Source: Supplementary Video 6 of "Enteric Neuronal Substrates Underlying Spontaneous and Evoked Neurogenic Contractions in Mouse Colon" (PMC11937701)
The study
The authors image calcium in cholinergic or nitrergic neurons of the myenteric plexus in unparalysed, ex vivo whole mouse colon, while tracking tissue movement, to relate neuronal activity to spontaneous and evoked contractions.

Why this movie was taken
It is the basic recording of nitrergic neurons around a spontaneous neurogenic contraction; no stimulus is given. In Nos1-GCaMP6f mice, nitrergic neurons express the calcium sensor GCaMP6f (greyscale, brighter when calcium rises). The middle colon is split open, pinned flat mucosa-side down and perfused at 35 to 37 °C; the paper places the oral end to the left and the anal end to the right. Single panel, widefield, 20x lens. This version is not motion-stabilised, so the tissue can shift or leave focus. Recordings were 2 min at 20 frames per second; the playback speed and exact span of this file are not stated. There is no scale bar or clock; the strip under the image appears to be a progress bar.

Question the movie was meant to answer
How does calcium activity in individual nitrergic neurons relate in time to tissue movement before, during and after a spontaneous contraction?

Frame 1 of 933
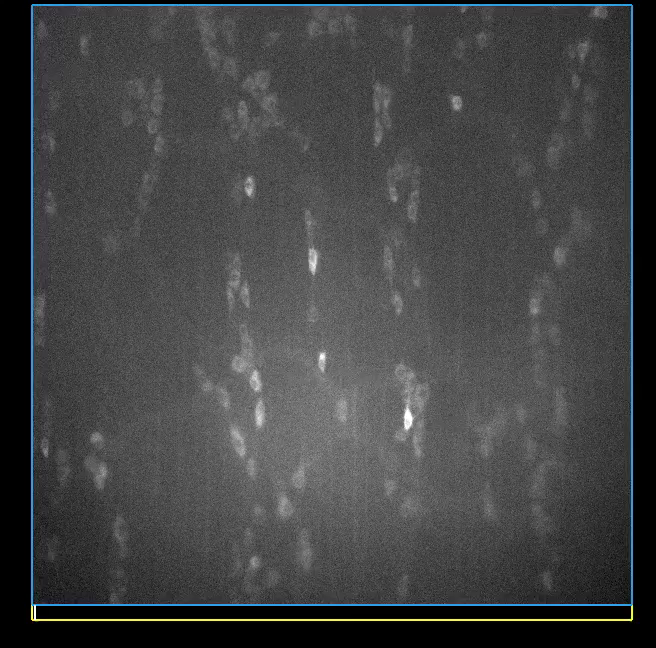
The nitrergic neurons of the myenteric plexus sit in ganglia between the colon's circular and longitudinal muscle layers. Here the ganglia form rows running around the gut's circumference, across the oral-to-anal axis. Cholinergic neurons and glia share these ganglia but do not carry the sensor, so gaps in the rows are not necessarily empty. From other work, many nitrergic neurons are inhibitory motor neurons that relax muscle through nitric oxide, often with purines or VIP as co-transmitters, while others are descending interneurons. Firing opens voltage-gated calcium channels, so a rise in GCaMP6f brightness serves as an indirect, slower readout of spiking. Because the muscle is not paralysed, the recording can test whether these neurons fire before, during or after a spontaneous contraction, and whether they are silenced or recruited with it.

At this moment the network is probably near rest: most cell bodies are dim, several with darker centres consistent with sensor-poor nuclei, and they show no ganglion-wide brightening. A few scattered neurons are much brighter, most strikingly one spindle-shaped cell beside dim neighbours in the same ganglion. These may be firing tonically or have just fired, but higher sensor expression or sharper focus could also explain it; only changes over time will tell.

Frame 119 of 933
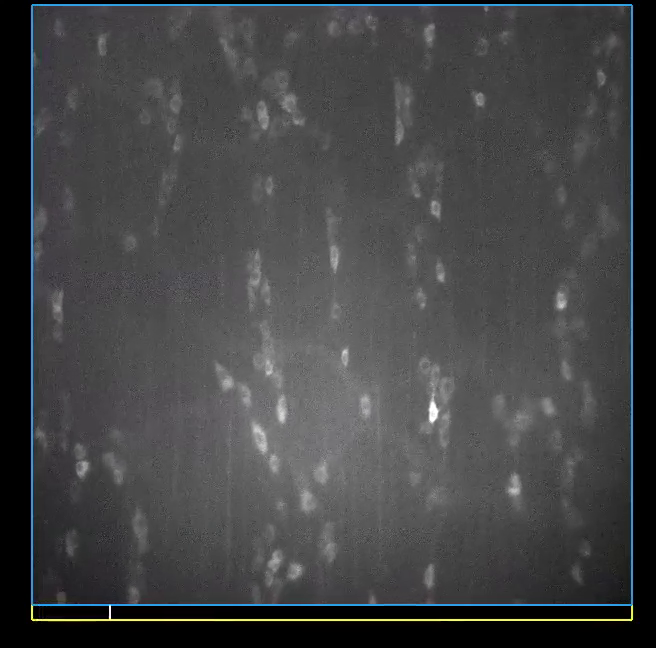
The nitrergic neurons are active, partly one by one and partly in brief shared bursts. In the middle strand, one cell brightens early, stays raised for a while, then fades. A round neuron in the neighbouring row toward the oral end flares and dims, and a cell below the spindle neuron's ganglion lights up briefly while its neighbours stay dim. Later a neuron at the far end of the spindle's own row peaks and falls. Around frames 45, 87 and 101, however, several neurons in separate rows rise within a frame or two while the background between them stays steady. That points to some common synaptic drive on top of private inputs, and it refines my "near rest" reading: this is ongoing activity, perhaps supplying inhibitory tone. The spindle neuron stays bright throughout, which fits sustained firing or high sensor expression.

The sheet sways gently around the gut by about 1% of the field each way, roughly once every 48 frames, as rhythmic phasic contractions might cause. It then slides anally late in the interval, slightly farther on the anal side, so the field lengthens by 1–2%. This pull may come from muscle shortening outside the field. No strong local contraction or sustained recruitment accompanies it yet.

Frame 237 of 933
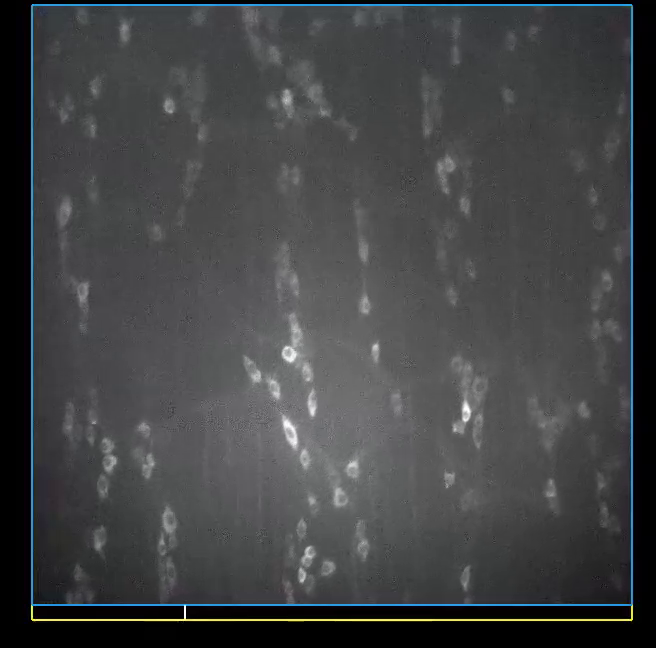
The nitrergic neurons now fire increasingly in shared bursts while the muscle starts to deform the tissue more. Near frames 129, 157, 199, 207 and 223, neurons in several rows brighten within one or two frames and then fade over the next ten or so. Cells of the oral rows, the middle strand and the spindle's row take part, and fine circumferential fibres and a linking strand brighten with them at the larger bursts. The background changes little, so a common synaptic drive, probably from interneurons, is likelier than flicker or refocusing. Membership varies: the oval neuron between the rows joins some bursts and not others, the neuron at the far end of the spindle's row stays raised between them, and the large oblong neuron in the row oral to the middle strand is bright throughout. By the end the round neuron of that oral row is the brightest.

The spindle neuron has dimmed a little and now shows a darker nucleus, so high expression alone is unlikely; its calcium probably fell, though refocusing may contribute.

The tissue slips anally, recoils, then moves anally again and farther, most on the anal side, which lengthens the field by a further 1–2%. The rhythmic sway around the gut continues. This fits pull from muscle shortening beyond the field, with local muscle passively stretched or perhaps relaxed.

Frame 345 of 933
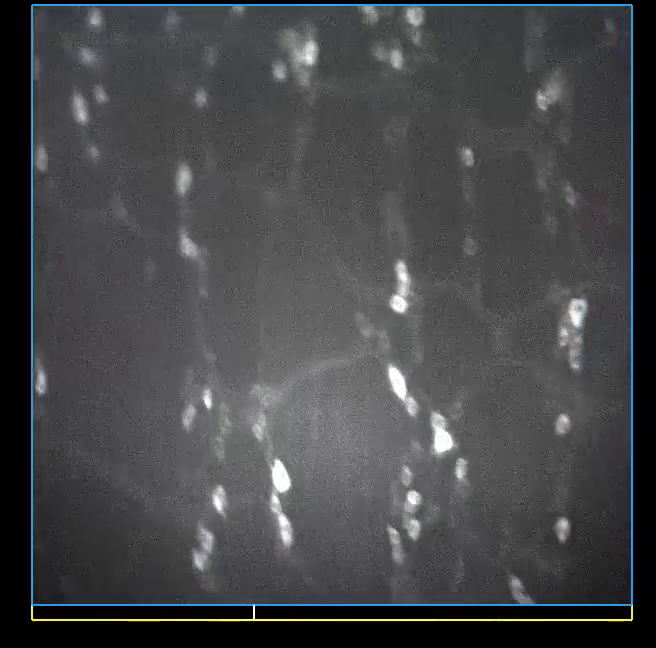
The nitrergic population splits into two groups as the tissue makes its largest movement so far: one falls silent, the other switches on. Shared bursts continue to about frame 267. The anal slide then speeds up from about 281 and carries the plexus a quarter of the field, and the neurons that had been firing fade: both middle-strand cells, the oval neuron, the small spindle beside it, and several in the oral rows and the spindle's row. Blur hides part of this, but they are still dim when focus returns after 329 beside intensely bright neighbours. While the tissue is still sliding anally, at about 319–325, the trio around the round neuron and the large oral-row cell flare; the large oblong neuron brightens further, and the broad pair follows. Near the reversal at 331 the large, previously dim neuron beside the original spindle cell fills with signal.

A similar split was reported in nNOS-GCaMP3 mice, where silenced cells were taken as inhibitory motor neurons and newly active ones as interneurons [PMC4639702]; neither identity is shown here. Losing the first group could lift tonic inhibition.

After 331 the tissue recoils orally and shifts around the gut. Rows first spread slightly, then draw about 5% closer, so local longitudinal muscle is probably shortening. Movement and silencing precede the clear recruitment, though stretch could drive either.

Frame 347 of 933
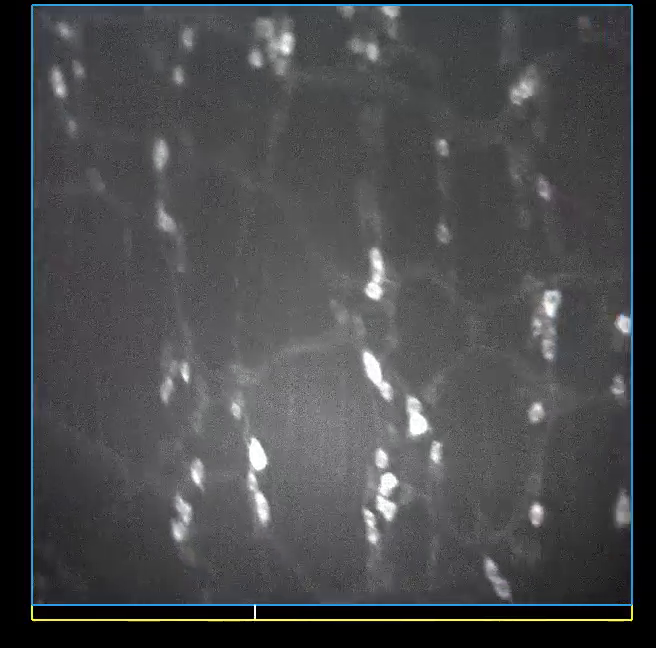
The nitrergic recruitment is spreading to more neurons while the muscle pulls the plexus along at its fastest. The large oblong neuron, the trio around the round neuron, the broad cell and the large oral-row cell stay very bright. Below them, two or three neurons in the next ganglion, which had lagged, brighten sharply, and one loses its dark centre. Nearby cells do not gain comparable brightness or sharpness, so rising calcium explains this better than refocusing. Part of the selectivity I inferred earlier was therefore delay: some neurons joined late. Staggered onset fits shared synaptic drive reaching cells at different latencies or firing rates, though ongoing movement leaves stretch possible. The small spindle and oval cells between the rows stay dim, so the split persists.

The tissue slides orally by about 4% of the field in two frames, and its circumferential shift is larger on the oral side, so the sheet is sheared. Row spacing falls by under 1%, but neurons within the rows draw about 2% closer around the gut, which suggests that local circular muscle is shortening as well as being pulled. Bright neurons at the anal edge were carried into view, so their onset is unknown. The recruited inhibitory neurons are therefore active during the shortening.

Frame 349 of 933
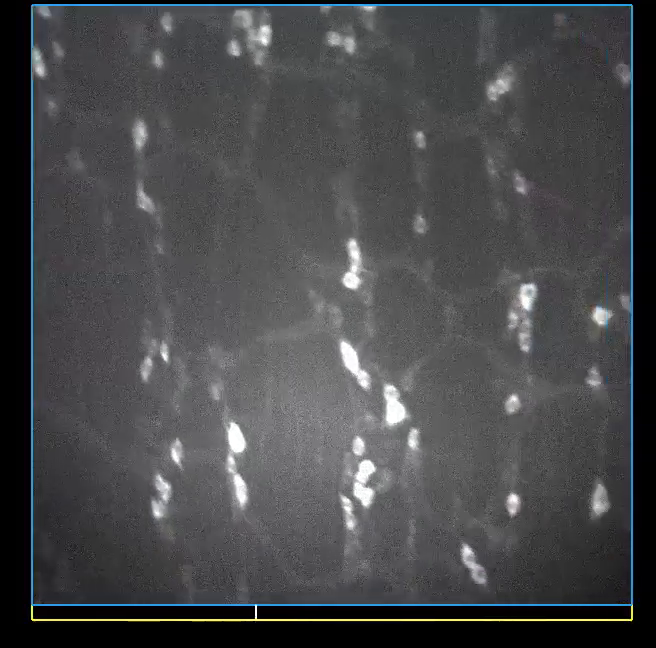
The nitrergic neurons remain strongly recruited while the muscle keeps carrying the plexus orally, so output from this subset is probably still high during the movement. The large oblong neuron, the large oral-row cell and the broad cell all stay very bright. The late-joining neurons in the ganglion below are filled until their dark centres and borders are mostly lost, so their calcium has stayed high. GCaMP6f sums closely spaced spikes, so continued firing probably sustains these signals.

Recruitment is still uneven: the small neuron above the large oral-row cell fades and softens, and the strand linking the rows weakens. Both could reflect falling calcium or a shift in focus, so I would not call this the start of recovery.

Row spacing again falls by under 1%, while neurons within the rows draw another 1–2% closer around the gut. Circumferential displacement is about twice as large orally as anally. The sheet is therefore shearing and narrowing together, consistent with local circular muscle shortening on top of an uneven pull from outside.

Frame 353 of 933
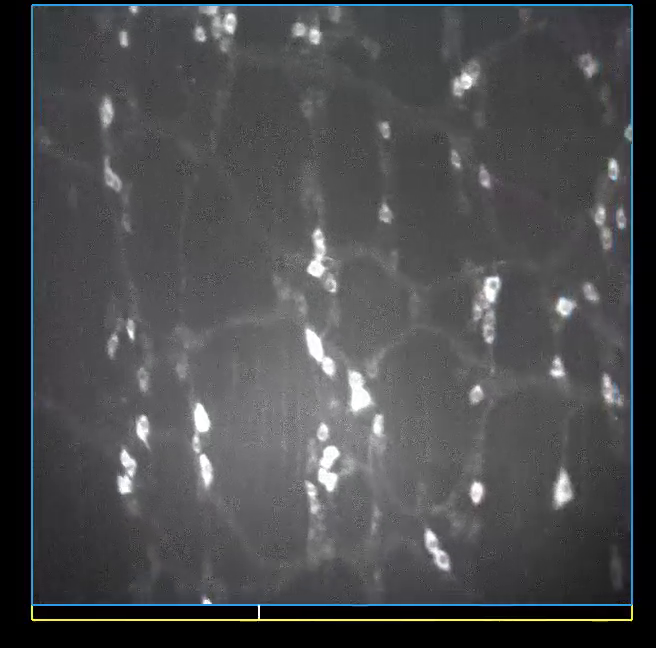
The nitrergic neurons recruited earlier keep their calcium high and a few more join, while the plexus still slides orally, now more slowly. Better focus gives a useful check. Many neurons show dark nuclei and crisp rims, yet the large oblong neuron, the large oral-row cell, the broad cell and the late-joining cluster below remain filled with signal. Blur therefore does not explain their brightness, and drive to them is probably sustained rather than a single short burst. The oval and small spindle neurons between the rows, active before the movement, are dim in the same sharper plane, so their silence is not lost focus either.

A neuron beside the round cell's trio appears abruptly, several times brighter than a few frames before. Silent neighbours gain little as strands sharpen, so calcium probably rose, with refocusing adding to it. The inter-row strand's return suggests its earlier weakening was loss of focus. Anal neurons carried into view are only moderately bright, consistent with selective recruitment.

Row spacing barely changes, but neurons within the rows come another 1–2% closer around the gut. Since frame 345 the local sheet has narrowed by 4–5%, so circular muscle is probably contracting here as well as being sheared from outside.

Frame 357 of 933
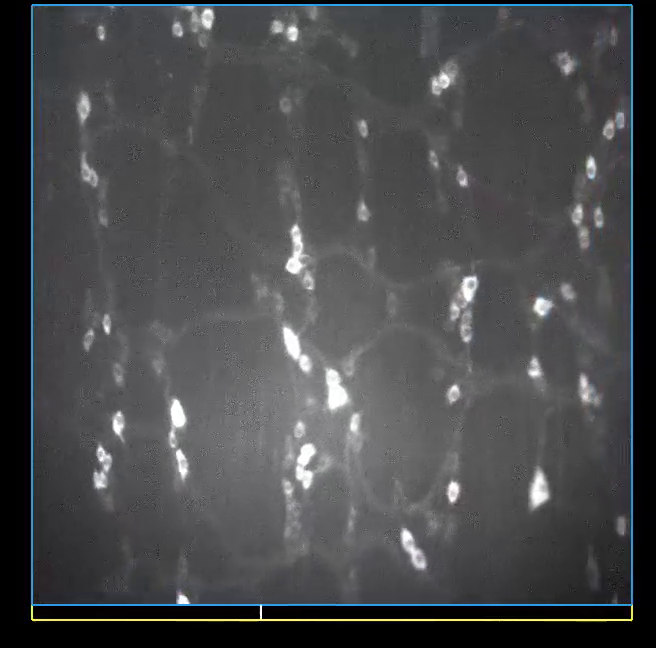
The nitrergic neurons are still recruited as the plexus slides further orally, but the response is becoming less uniform. The large oblong neuron, the broad cell and the large oral-row cell stay filled with signal, so their firing has probably continued. The late-joining cells below, earlier merged, now separate into distinct bodies, and the lower oral-row neuron regains a dark nucleus. This may be an early calcium fall as their drive weakens. However, nuclei and rims also sharpen in other ganglia, and a faint curved strand appears on the oral side, so a changed focal plane could explain much of it. I would not yet call it recovery.

Oral movement is nearly equal across the rows and the neurons within each row keep their spacing, so shortening has paused in both muscle layers. Circumferential displacement is small orally and almost absent anally. More neurons enter at the anal edge with dark nuclei and modest signal, as expected if recruitment is selective.

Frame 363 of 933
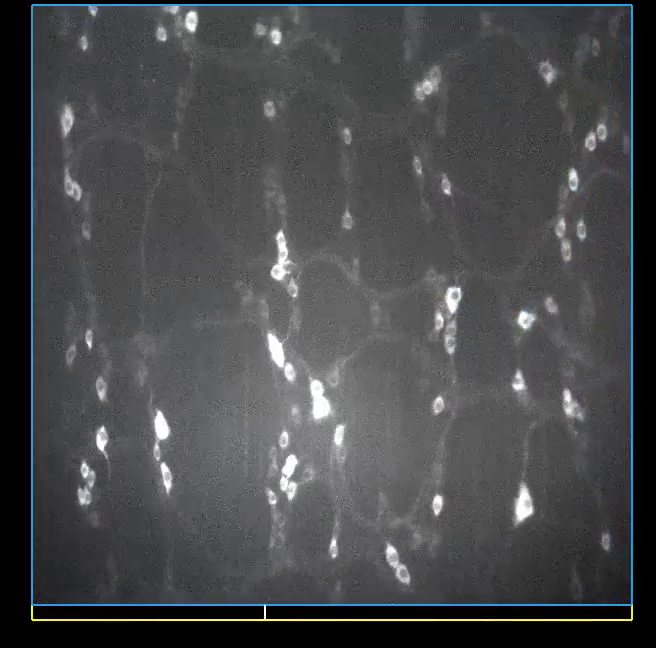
The nitrergic response is becoming staggered as the oral slide slows: some neurons seem to be losing drive while others probably gain it. In the strand below the broad cell, a small oblong neuron fills slightly more although neighbouring nuclei sharpen, so calcium possibly rose. The original spindle neuron, in the ganglion farther anally, brightens more clearly. Another neuron farther along the small oblong cell's strand appears abruptly as the focal plane shifts, making refocusing the likelier cause there. The large oblong, broad and large oral-row cells stay filled, consistent with sustained firing. By contrast, the late-joining cluster separates further, a modest hint of falling calcium, though sharper focus contributes.

Longitudinal spacing barely changes, but within several rows the neurons farther along the circumference move more than those at the other end, lengthening the sheet around the gut by 1–2%. Local circular muscle is therefore starting to lengthen after its shortening. Relaxation would fit nitrergic output, but outside pull or tissue tilt could do the same.

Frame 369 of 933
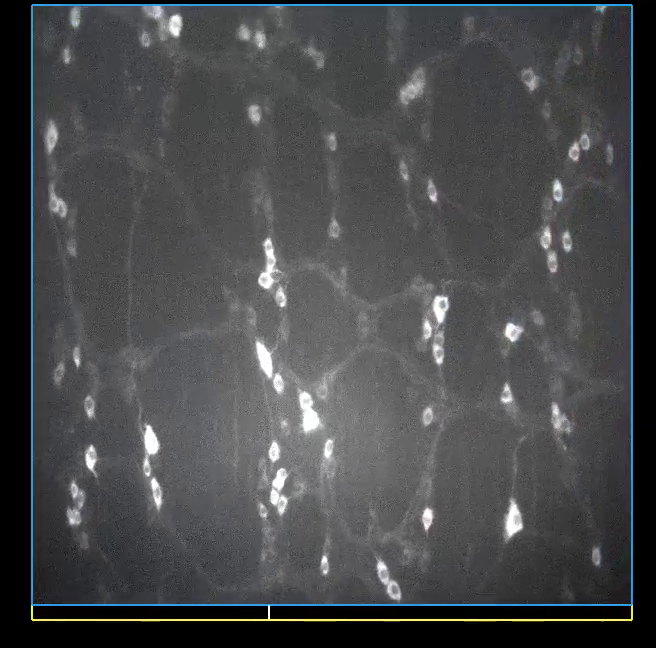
The recruited nitrergic neurons are beginning to diverge, some easing and others still gaining, while the muscle keeps deforming the plexus. The small oblong neuron stays bright but with a paler centre, the late-joining cluster starts to separate, and the large pyramidal neuron near the anal edge now shows a dark nucleus. Sharper interganglionic strands mean focus contributes, but fading in some cells probably reflects weakening drive. Meanwhile the neuron beside the round cell's trio flares again and the small oval one above the late-joining cluster brightens. The large oblong neuron and broad cell stay filled, so output from the recruited group has not ended. In this sharp plane the oval and small spindle neurons between the rows still show only faint bodies, so the cells silenced earlier remain silent.

The tissue still slides orally, but circumferential movement is now at least as large in much of the field. Neurons farther along the middle rows again move most, lengthening the sheet around the gut by roughly 2%, while the rows stay equally spaced. The circular muscle there is therefore probably relaxing or being stretched. However, a cluster at the less-moving end blurs as strands elsewhere sharpen, which makes tissue tilt a stronger alternative than before.

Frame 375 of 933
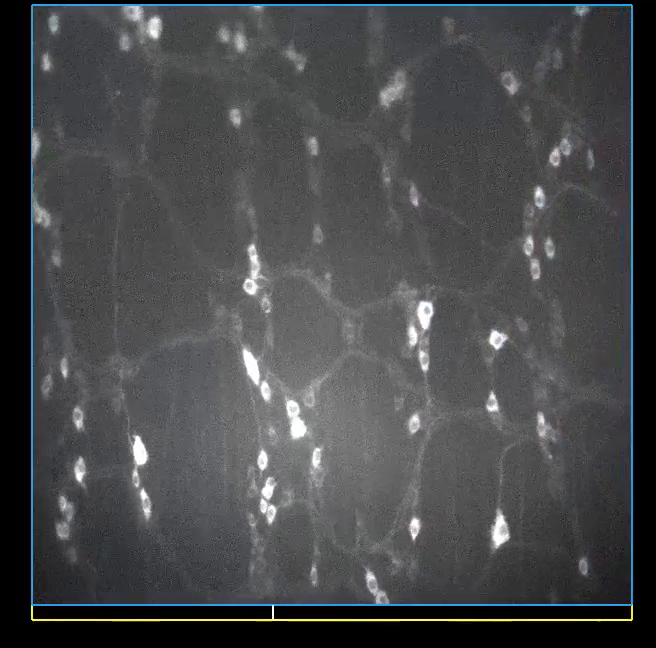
The nitrergic neurons are still engaged but give a mixed picture, while the muscle's pull now shears the plexus more clearly. The large oblong neuron, the broad cell and the large oral-row cell stay filled with signal, so drive to this core group has probably outlasted that to other cells. The late-joining cluster remains split into separate bodies and does not flare again, in keeping with a decline. No new neuron is clearly recruited.

The ends of the rows that shift least around the gut slide orally nearly twice as far as the opposite ends, so the rows lean; their spacing stays almost constant, without clear further longitudinal shortening. The sheet also lengthens around the gut by another 1% or more, consistent with circular muscle being stretched or relaxing. Neurons at the faster-sliding end soften while anal-side strands and fine circumferential fibres, perhaps axons beside the circular muscle, become clearer. That supports tissue tilt, so I would not read the softening as lost activity or the clearer fibres as axonal firing.

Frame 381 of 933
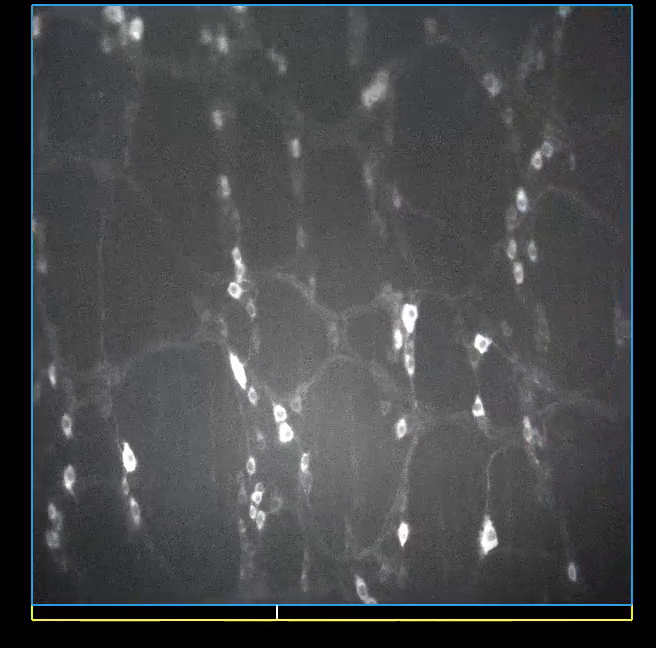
A neuron newly fires as others lose drive, so the nitrergic response is turning over rather than ending together. In the row of the round cell's trio, a neuron between that trio and the faster-sliding end appears abruptly late in the interval, where only faint strand was visible before. Its neighbours stay soft, so a burst with rapid calcium entry is likelier than refocusing. It belongs to a stretch of the row whose cells burst before the contraction and then fell silent, so at least one silenced neuron can still be driven briefly.

The core group shows its first hint of decline: the large oral-row cell and the broad cell have slightly paler centres, and the broad cell's partner regains a clear nucleus. The late-joining cluster fades further. Surrounding haze also weakens, consistent with less activity in out-of-focus neurites, although tilt could contribute. The large oblong neuron stays filled, so drive has probably narrowed without stopping.

Muscle pull still shears the plexus orally with row spacing kept, lengthening it around the gut by nearly another 1%. Circular muscle shows no local shortening in this interval, consistent with passive stretch or nitrergic relaxation.

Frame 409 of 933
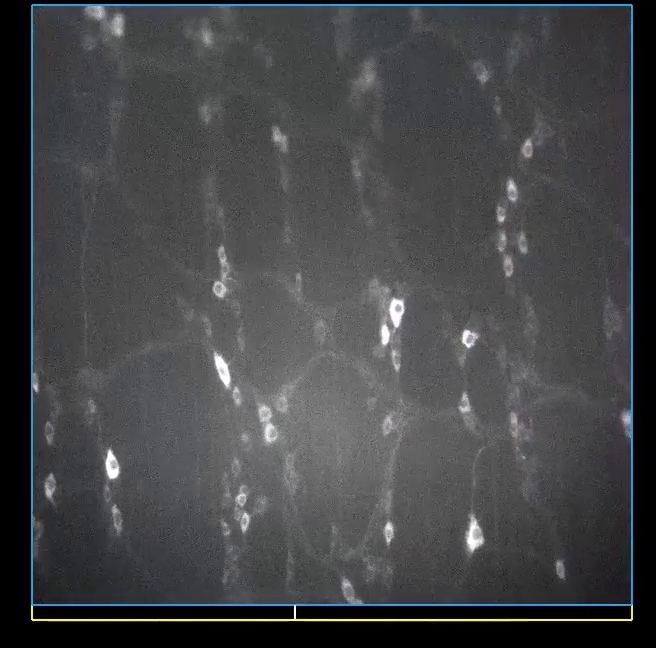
Nitrergic drive is now waning across much of the recruited group, while the local muscle lengthens in both directions. The broad cell and its partner regain dark nuclei, as does the large oral-row cell, and the large oblong neuron's centre pales late. The small oblong neuron and one beside the inter-row strand sink toward background. Much of this fading continues while the oral slide nearly pauses, and several rims stay crisp, so falling calcium is likelier than refocusing. The neuron I called newly firing has already softened away, suggesting a short burst, though its neighbours blur too. In contrast, the original spindle neuron and the large nucleated cell beside it stay at full brightness, the anal pyramidal cell persists, and one neuron in a blurred row brightens late, so output has not ended. The oval and small spindle neurons between the rows stay dim.

Oral movement then resumes, larger orally than anally, spreading the rows by about 1%. The sheet also lengthens around the gut by 1.5–2%. Both muscle layers are probably relaxing or being stretched; the lag of GCaMP6f and of muscle leaves nitrergic relaxation plausible but unproven.

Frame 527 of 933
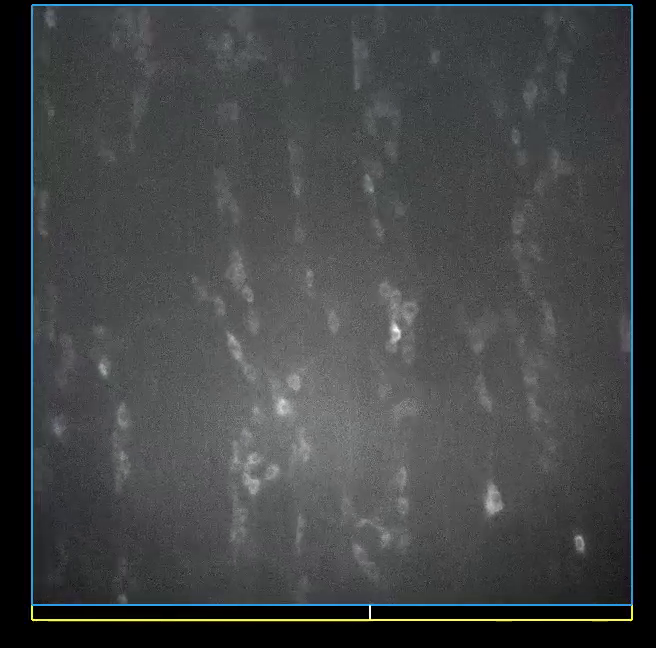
The nitrergic population falls back toward sparse firing in steps, while the local circular muscle shortens twice. The round cell's trio, the broad pair and the cells beside the spindle neuron fade first, mostly by about 445. The large nucleated neuron next to the spindle, the large oblong neuron and the large oral-row cell outlast them and decline only toward about 480–500. Blur and the loss of strands exaggerate this, but recruited cells that stay resolved also show dark nuclei, so calcium very probably fell. Some firing persists: neurons in the late-joining cluster flare near 450 and again near 505, and one of the broad pair is bright at the end. The spindle neuron, dim by about 490, brightens again from about 515 while its large neighbour stays dim, so the two are driven separately.

Neurons within the rows draw about 5% closer around the gut near 470–480, spread again by about 495, then draw in by roughly 6–8% by the end. The sheet moves a long way around the gut one way and then reverses. Loss of focus makes these strains approximate, but circular muscle is probably contracting here. Waning output from the recruited neurons could permit this, but unlabelled cholinergic drive or passive recoil may also contribute. Along the gut the sheet slides orally, then returns anally, and begins short back-and-forth jerks.

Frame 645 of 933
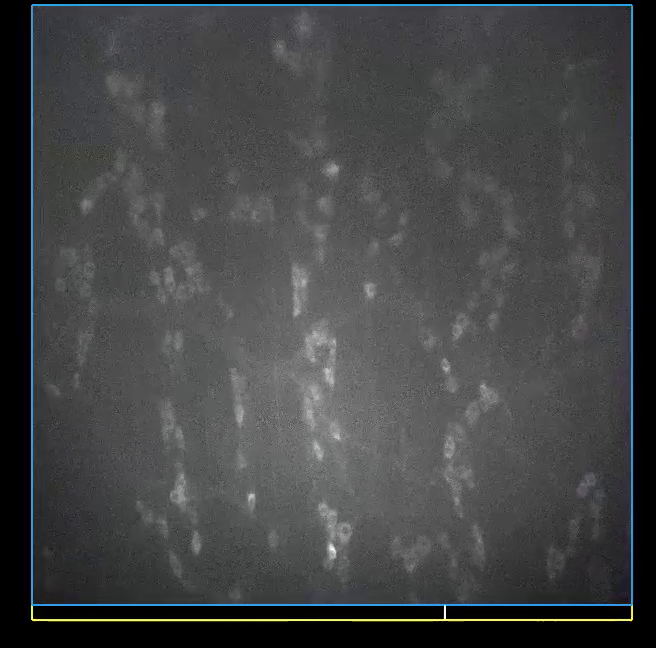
The nitrergic network shows only scattered firing, sparser than before the contraction, while muscle still carries the plexus a long way around the gut. The original spindle neuron stays filled with signal for most of the interval and weakens only at the end, while its neighbours keep dark nuclei, so its own drive probably persists. The broad cell dims and regains a dark nucleus even as focus improves, which supports falling calcium. In the row oral to the middle strand, a neuron that had been silent through the contraction flares two or three times near 555–590, so silenced cells are starting to fire again. Another neuron farther oral flares late, and a small one between these rows brightens at the end. No burst shared across many rows is visible.

The sheet shifts circumferentially by about a third of the field, quickly then slower, moves slightly anally, then slides orally with repeated small jerks, perhaps phasic contractions. Anal rows end up moving farther, so row spacing shrinks by roughly 4%, with about 5% shortening around the gut. Both muscle layers may be contracting mildly, or recoiling from their earlier stretch. Neither needs renewed nitrergic recruitment, and none is visible. Several recruited cells have left the field, so their recovery cannot be followed.

